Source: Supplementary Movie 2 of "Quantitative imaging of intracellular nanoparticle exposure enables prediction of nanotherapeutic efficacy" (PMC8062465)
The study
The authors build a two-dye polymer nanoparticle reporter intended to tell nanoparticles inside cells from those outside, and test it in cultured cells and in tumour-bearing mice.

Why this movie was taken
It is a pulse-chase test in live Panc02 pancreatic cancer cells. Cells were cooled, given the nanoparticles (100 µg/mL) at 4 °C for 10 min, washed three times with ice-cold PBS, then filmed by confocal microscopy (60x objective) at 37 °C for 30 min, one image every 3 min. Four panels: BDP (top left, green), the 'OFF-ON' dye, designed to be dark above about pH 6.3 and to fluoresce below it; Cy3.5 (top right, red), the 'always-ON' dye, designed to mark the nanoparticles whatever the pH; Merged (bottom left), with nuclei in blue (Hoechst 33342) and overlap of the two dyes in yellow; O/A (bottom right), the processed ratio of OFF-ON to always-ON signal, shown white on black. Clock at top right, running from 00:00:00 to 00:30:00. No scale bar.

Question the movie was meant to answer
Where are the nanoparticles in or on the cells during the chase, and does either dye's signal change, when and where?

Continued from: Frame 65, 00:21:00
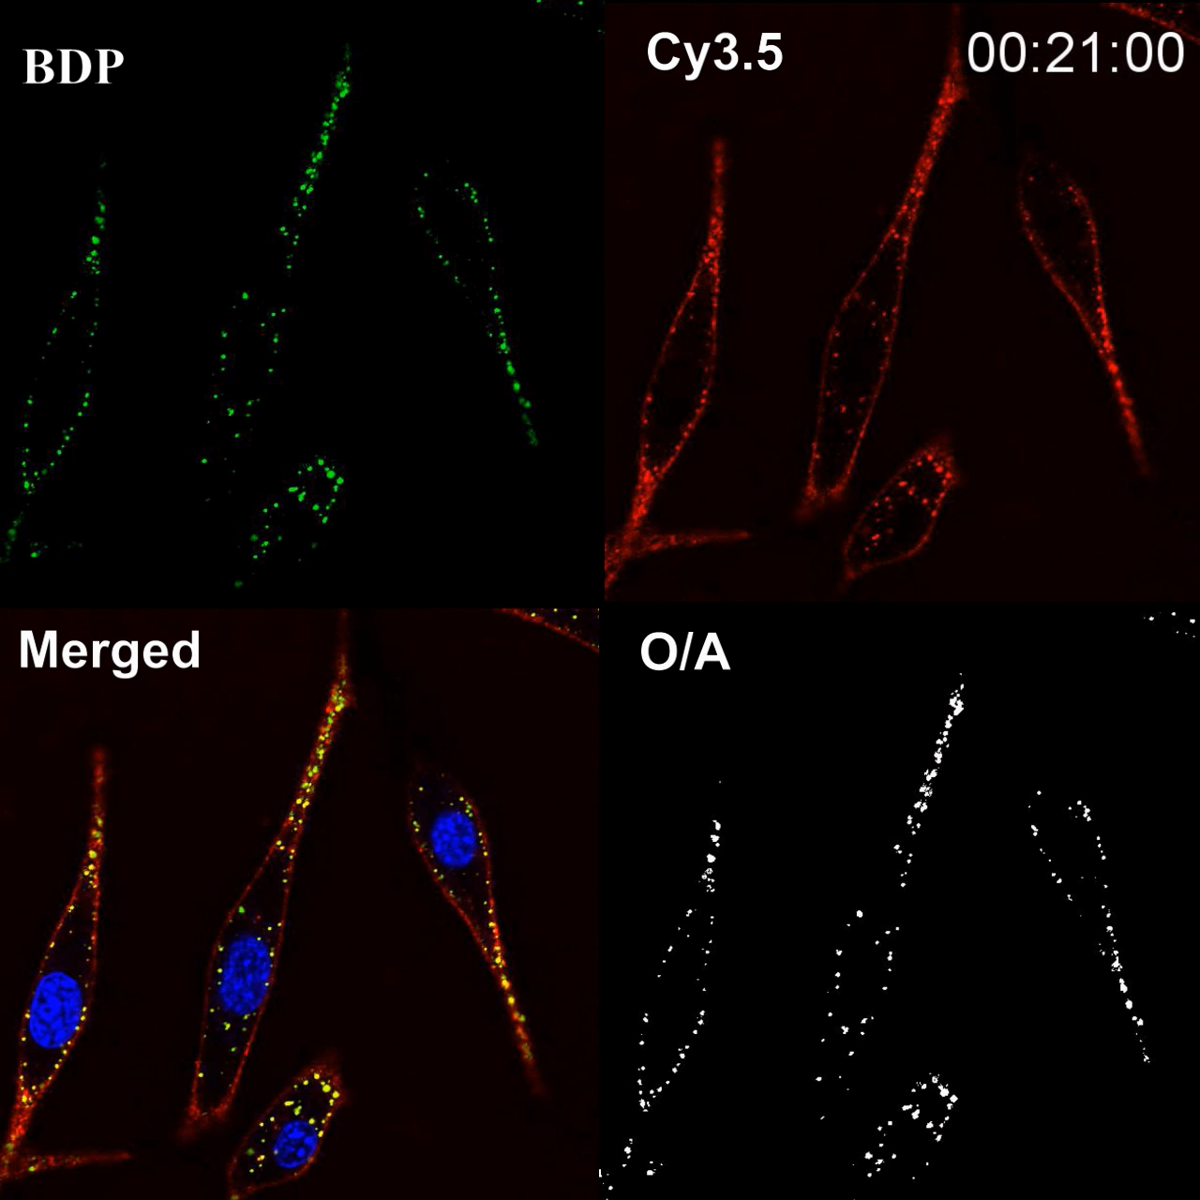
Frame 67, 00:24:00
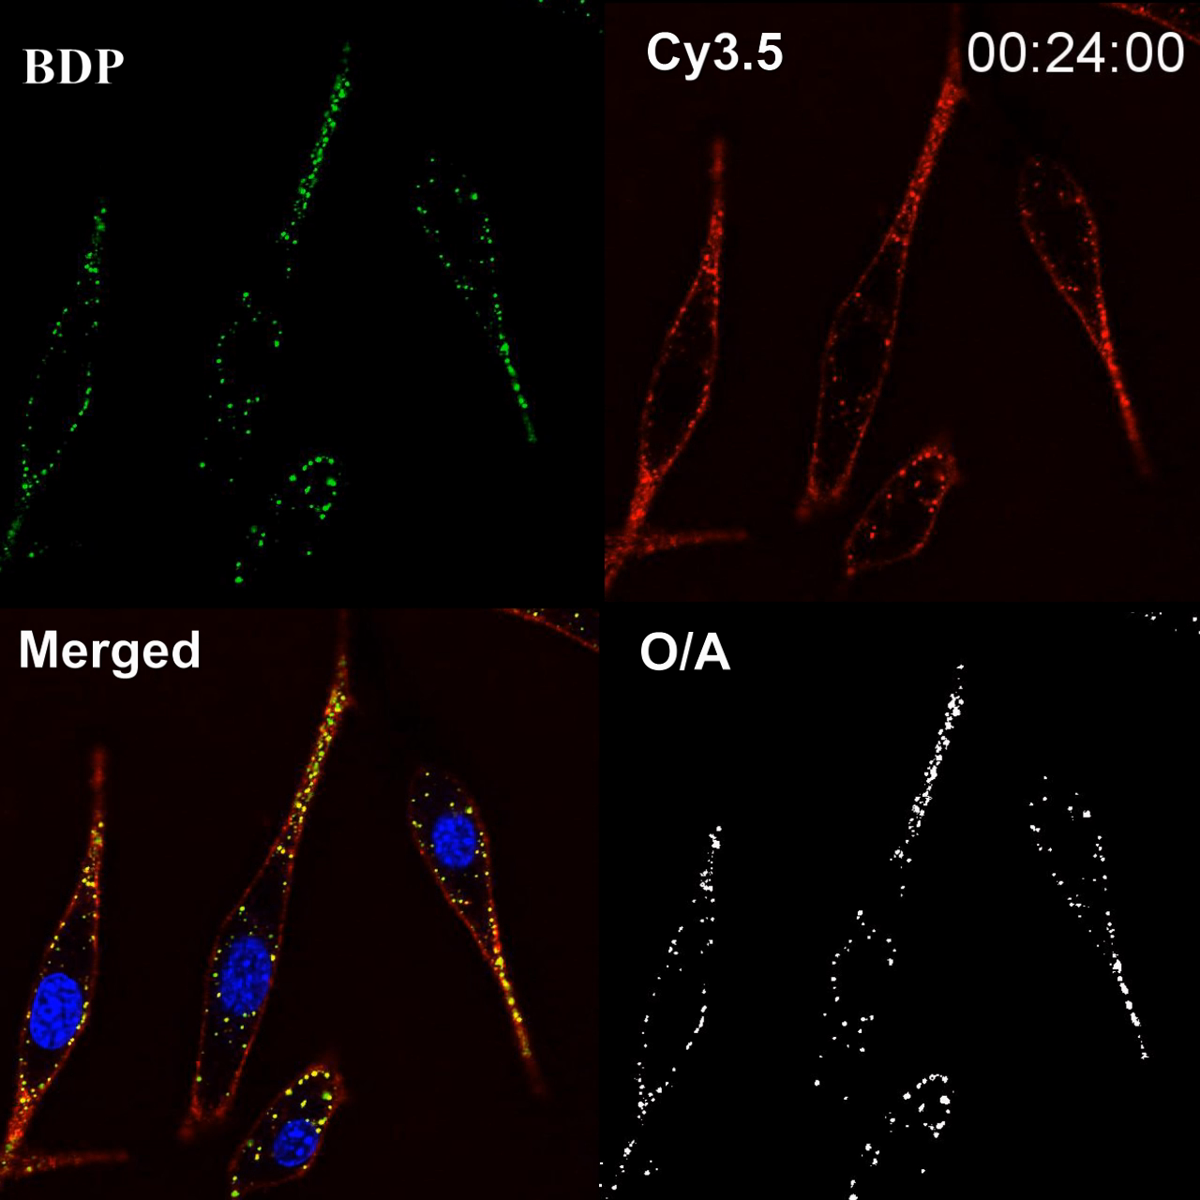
Acidic cargo is redistributing rather than simply pooling into fewer, larger endosomes. The largest cell again has an arc of BDP and O/A spots close to the process side of its nucleus, and its body has regained small spots. Its long process holds more, closely packed spots, while clumps remain near its outer end. The fusion trend I described at 21 minutes therefore does not hold in this cell; vesicles moving through the optical section, or a small focus shift, explain the swings more simply.

The single-tailed cell now has more spots inside its cytoplasm, between nucleus and tail and around the opposite end. Some carry Cy3.5 too, so cargo is probably moving inward there, while its tail stays crowded.

In the smallest cell, large double-labelled endosomes form a loose ring at the end away from the nucleus, but the group on the nucleus's far side has thinned, so cargo around its nucleus is not steadily building up. Rims remain Cy3.5-positive, and the horizontal process is still mostly BDP-dark.

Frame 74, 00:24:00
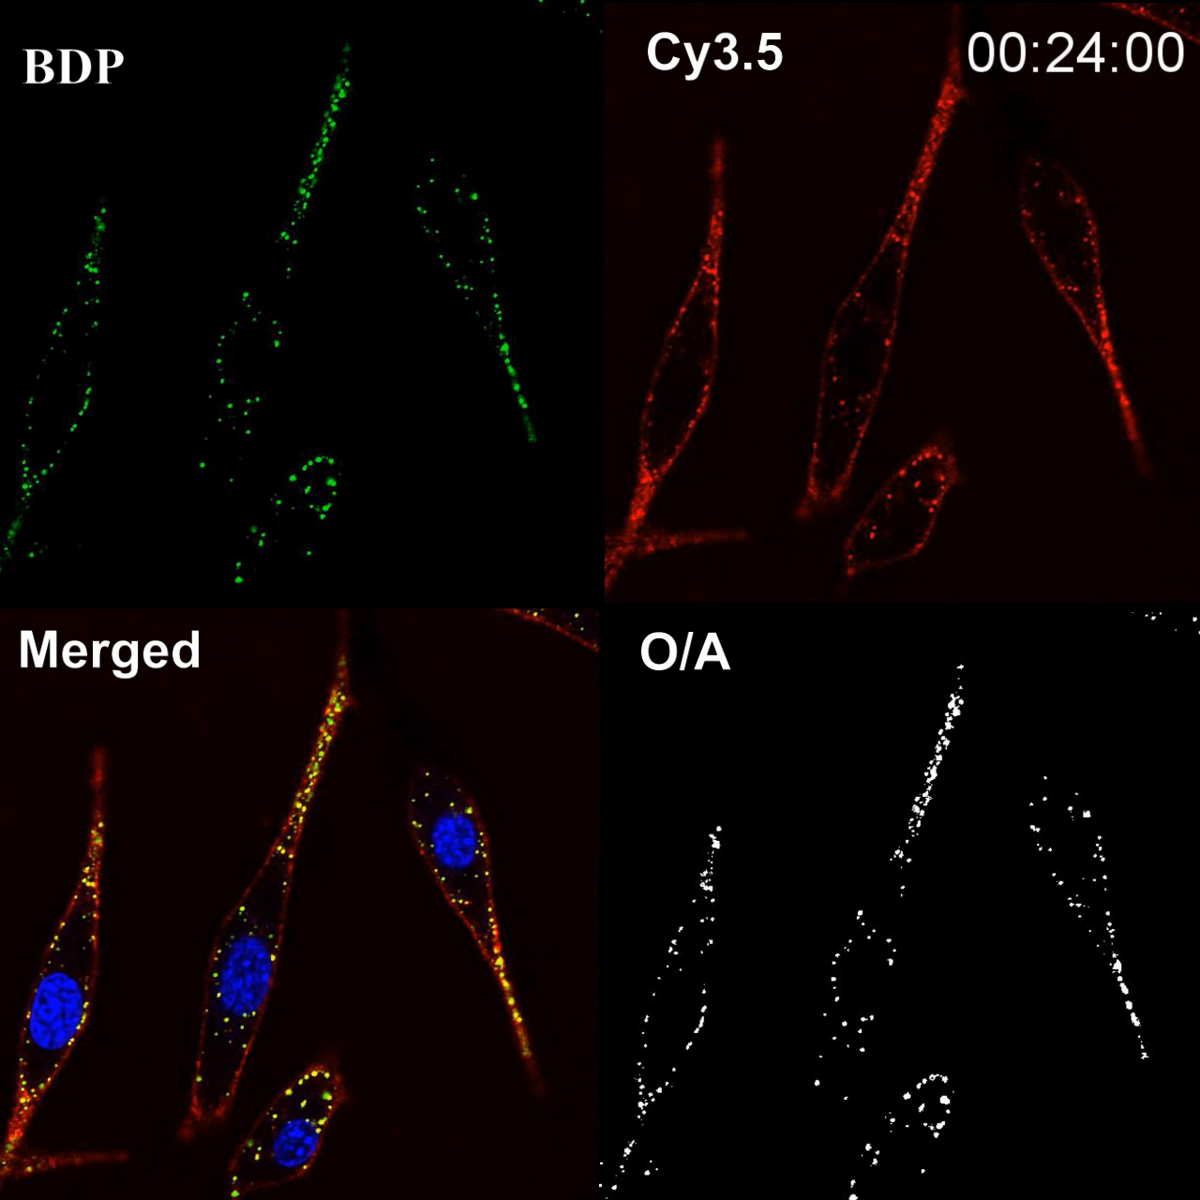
The cells have not advanced in biological time: the clock still reads 00:24:00 and this is the same exposure, so the unchanged puncta do not mean that uptake, transport or acidification has paused.

This time point does qualify my 9-minute reading that dim tips simply acidify later. The outermost end of the single tail, and that of the upward process on the horizontal-process cell, carry Cy3.5 but almost no BDP, while the stretches just behind them are crowded with acidic vesicles. The upward process is not a place without uptake, however: a weak BDP spot lay near its tip in every image from 3 to 21 minutes and has only now disappeared. An acidic vesicle there may have moved back along the process or left the optical section. The single tail's end is the better case for particles staying on the surface, perhaps because little endocytosis occurs there or because new vesicles leave before they acidify. Cy3.5 looks diffuse at both ends, so the section may be grazing membrane and missing vesicles at another depth. The smallest cell shows a similar boundary: its acidic endosomes lie just inside a Cy3.5-positive, BDP-dark patch at the end away from its nucleus.

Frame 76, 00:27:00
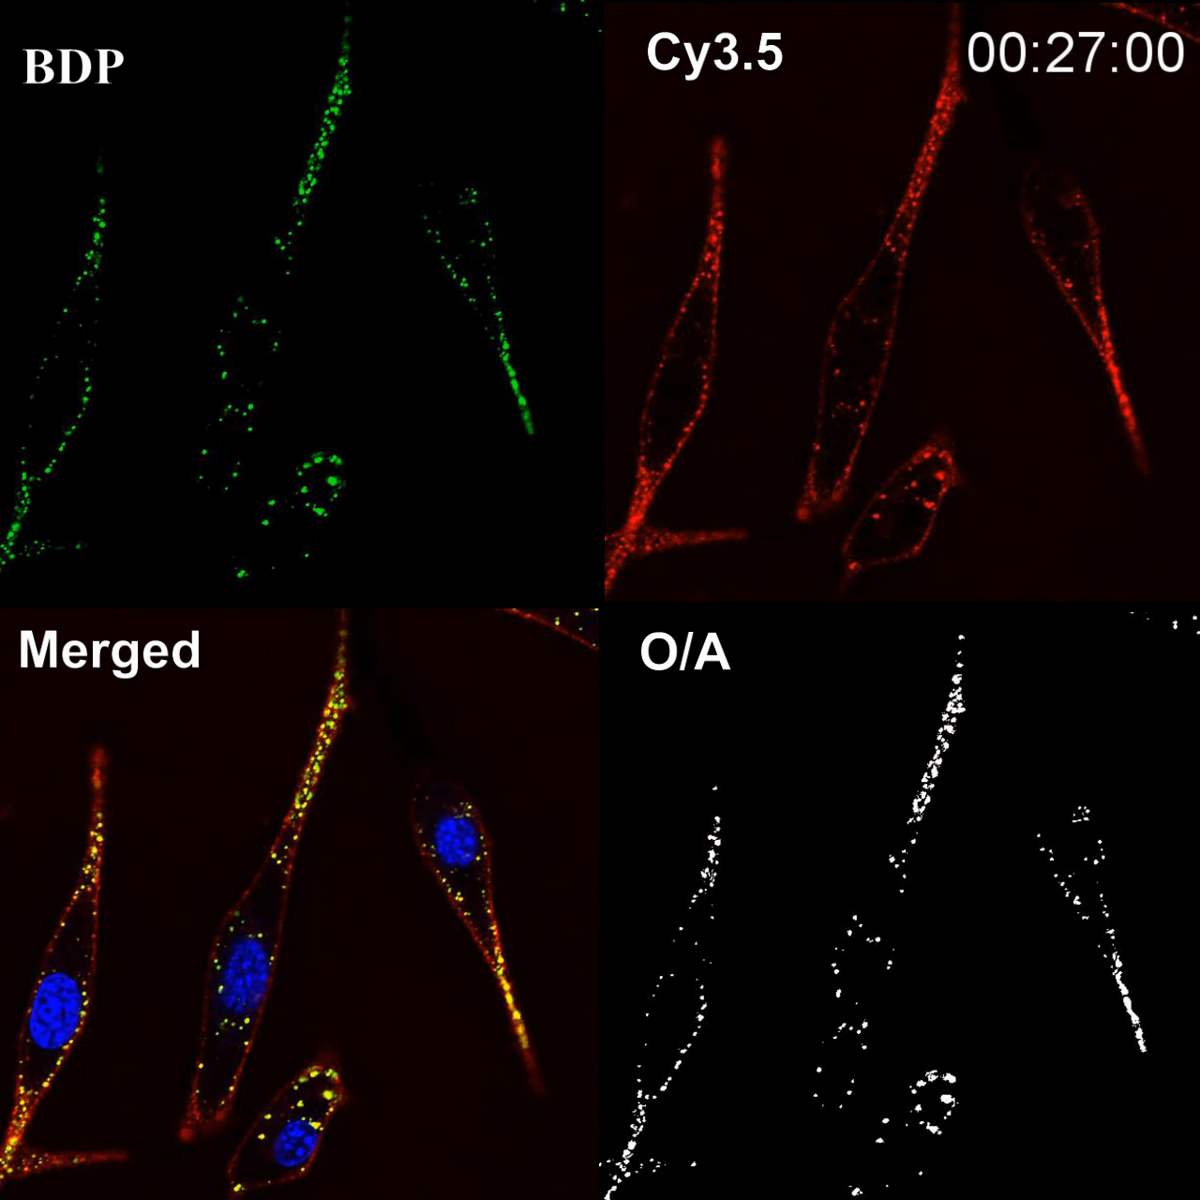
The optical section has probably shifted within the cells, so the new acidic vesicles cannot all be read as fresh uptake. Nuclear cross-sections shrink abruptly, by about a quarter in the largest cell and a seventh in the single-tailed cell. At the same time Cy3.5 brightens in the low-lying processes and in the haze between cells, as it would if the section now lay at a different depth.

In that new view the horizontal process shows a string of BDP spots with scattered O/A points beyond its base, brighter than the few weak ones seen intermittently since 9 minutes. Faint BDP is again visible near the tip of the upward process and extends further out along the largest cell's long process. These regions do hold acidic cargo, but when it arrived is uncertain. The single tail's outermost end is still BDP-dark.

In the single-tailed cell, scattered spots at the rounded end have given way to a small BDP cluster against the nucleus. Inward transport along microtubules could gather them, but the Cy3.5 rim there has also faded, as a depth change would predict.

The smallest cell's endosomes form larger clumps bright in both dyes, including one beside the nucleus, consistent with fusion or tight clustering pooling cargo. Cy3.5 rims persist.

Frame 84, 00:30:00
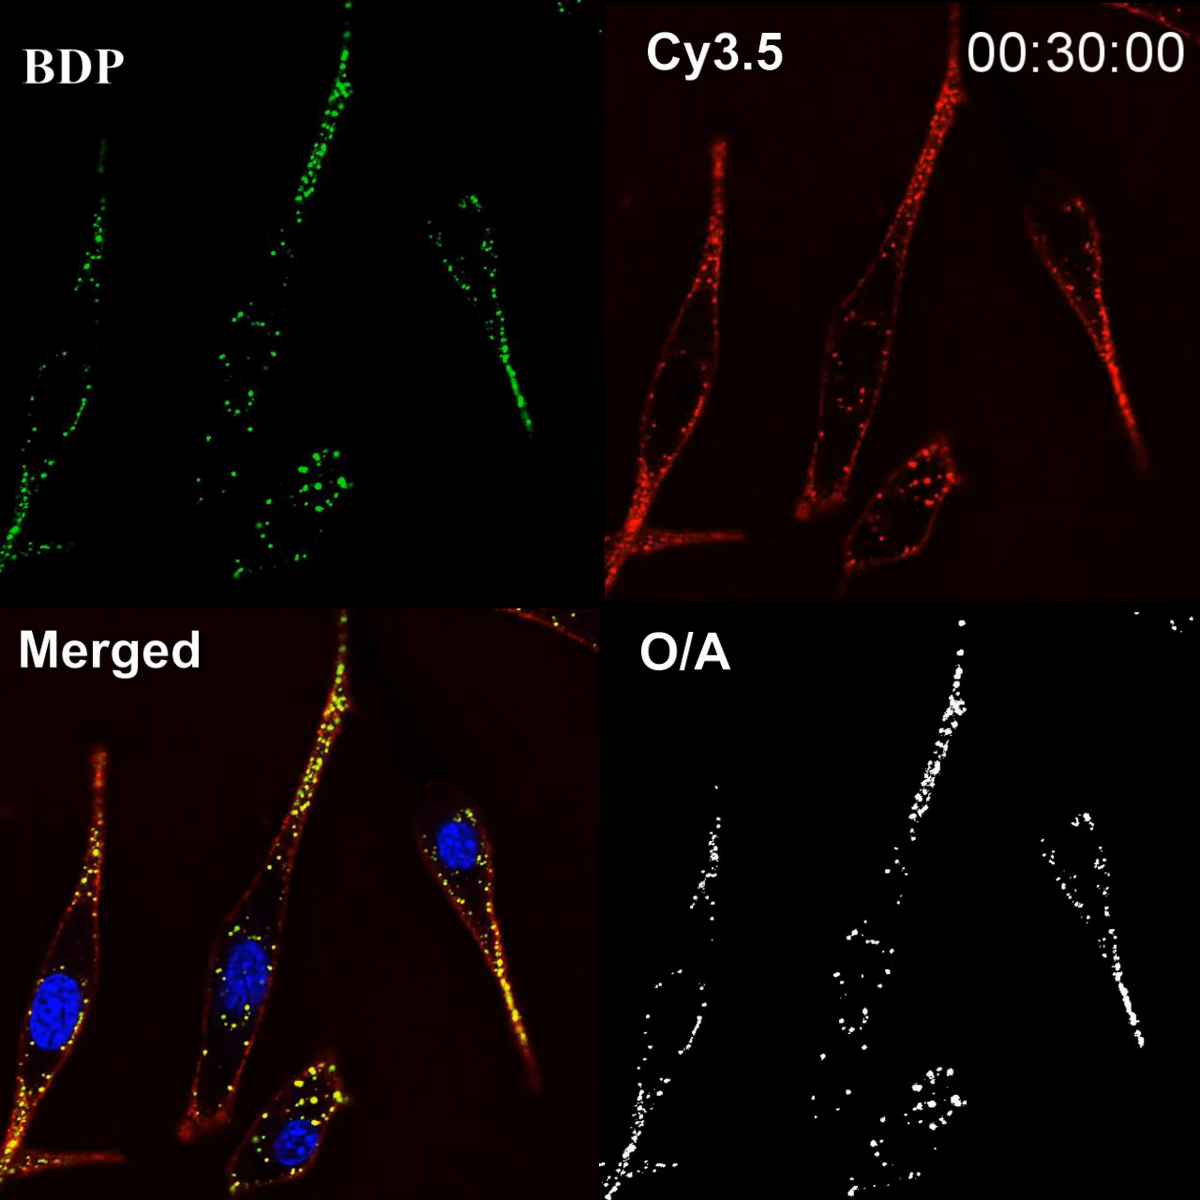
Acidic cargo appears closer to the nuclei in several cells, but part of this probably reflects the depth of the section. In the largest cell, BDP puncta with matching interior Cy3.5 and O/A spots form an arc tight against the blunt-end side of the nucleus, with others on the process side, while the blunt end has thinned. Its nuclear cross-section is now only about 60% of its starting area and a few spots overlie the nucleus, so the section probably passes near one face of it. The horizontal-process cell has puncta capping its nucleus, and the single-tailed cell's perinuclear cluster persists and brightens. Endosomes in other mammalian cells move along microtubules toward the nucleus as they mature (PMC7737607), which could contribute, though earlier arcs here came and went.

The smallest cell keeps its largest double-labelled endosomes and has gained many smaller separate ones, so pooled cargo persists while more vesicles come into view or form.

The single-tailed cell's tail, measured by Cy3.5, is now about a sixth shorter than at the start, so that cell has partly retracted it; the outermost end is still BDP-dark. The horizontal process keeps its BDP string. After 30 minutes, BDP marks mainly punctate, probably acidified vesicles, while Cy3.5 still traces BDP-dark rim, so uptake remains incomplete.

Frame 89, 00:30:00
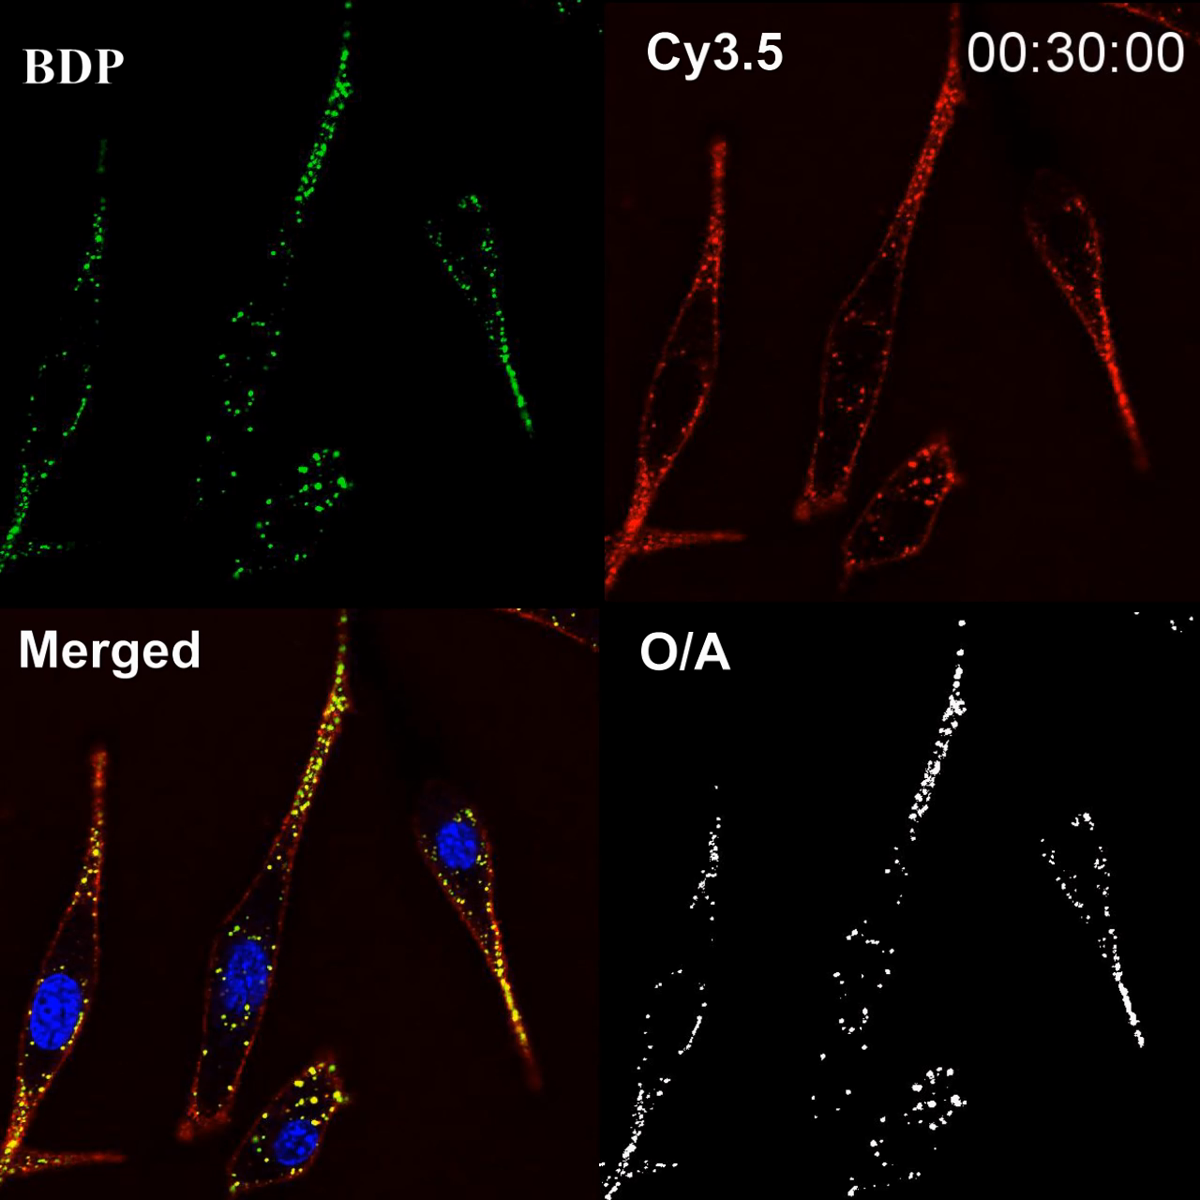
The cells have not advanced in biological time: the clock still reads 00:30:00 and this is the same exposure, so the unchanged puncta do not mean that transport or acidification has finished.

This endpoint gives little support to transport toward a single microtubule-organising centre. In the largest cell, acidic vesicles flank both ends of the nucleus, whereas one such centre should favour a single cluster. The nucleus may simply exclude vesicles from its own space, leaving dispersed ones around its edge.

Over the chase, Cy3.5 shows particles passing from rim alone to rim plus interior vesicles, while BDP switches on in discrete spots from 3 minutes onward. Rim that stays BDP-dark supports a switch tied to uptake. Proving that acidity causes it would need a proton-pump inhibitor, and naming the compartments would need endosome or lysosome markers; this movie has neither.

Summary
Panc02 cells bind nanoparticles to their plasma membrane in the cold, then take them up once warmed, and BDP appears to switch on as the enclosing vesicles acidify. At 0 min, Cy3.5 outlined every cell, cell interiors were dark and BDP was almost silent. By 3 min, BDP puncta lay on or just inside the rims, probably early endosomes. By 6 min, the smallest cell had many double-labelled vesicles deep in its cytoplasm, and from 12 min the largest of them grew and gained Cy3.5, perhaps through fusion, clustering or continued loading. Other cells lagged: their puncta first crowded the processes and periphery, then appeared in the largest cell's cytoplasm from 12–15 min and around its nucleus from 18 min. Vesicle arcs came and went, so transport was not steadily inward in these images. The horizontal process showed only a few weak, intermittent BDP spots beyond its base until a string appeared at 27 min. At that time nuclear cross-sections shrank abruptly, so the optical section had probably moved and the late perinuclear and process changes are partly uncertain. The single-tailed cell also drew in its tail by about a sixth. Cy3.5 rims lost about a quarter of their brightness by 3 min and roughly half by 30 min but persisted, so uptake was incomplete, although bleaching or detachment could also dim them.

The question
The particles begin on the cell surface and progressively occupy vesicles inside, while some remain at the rim through 30 min. Cy3.5 mainly redistributes: its rim weakens and interior spots appear. BDP changes from nearly dark to bright puncta by 3 min, first near the periphery and later deeper, and its total signal has not levelled off by 30 min, while much Cy3.5-positive rim stays BDP-dark. In the paper's companion movie of A549 cells, particles in the bathing medium also stay BDP-dark for 30 min, so time in medium does not switch the dye on. The movie answers where and when clearly at the level of whole cells. Frames at 0, 3, 6, 15 and 24 min show it best, with 30 min as the endpoint at a changed depth. It answers the mechanism only partly: puncta touching the rim cannot be assigned inside or outside, and pH was not manipulated. O/A maps activated spots but does not visibly grade their acidity; in a similarly built reporter the switch is confined to about 0.3 pH unit (PMC4600749), so BDP is better read as on or off than as a pH scale.

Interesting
1. The smallest cell internalises particles sooner and builds larger endosomes than its neighbours' cell bodies. Cell-cycle stage, membrane tension or section depth could explain this. The difference is clear, its cause unknown, and only one cell shows it. Three-dimensional imaging of many cells with a cell-cycle reporter would test it.

2. The processes are crowded with acidic vesicles early, yet the single tail's outermost end and the horizontal process lag despite carrying Cy3.5, while the upward process has a weak BDP spot near its tip from 3 min. Endocytosis may be locally restricted, or vesicles may leave before acidifying; a section that grazes membrane there could also hide them. I am moderately confident of the pattern, less of its cause. Fast three-dimensional imaging of a clathrin or caveolin marker, with microtubules disrupted, would separate these.

3. In the smallest cell, most distinct interior Cy3.5 spots already carry BDP by 6 min, suggesting that acidification precedes or accompanies inward movement. I am moderately confident, since dim neutral vesicles could be missed. Imaging every few seconds with Rab5 and LAMP1 markers, with and without bafilomycin, would test this order.

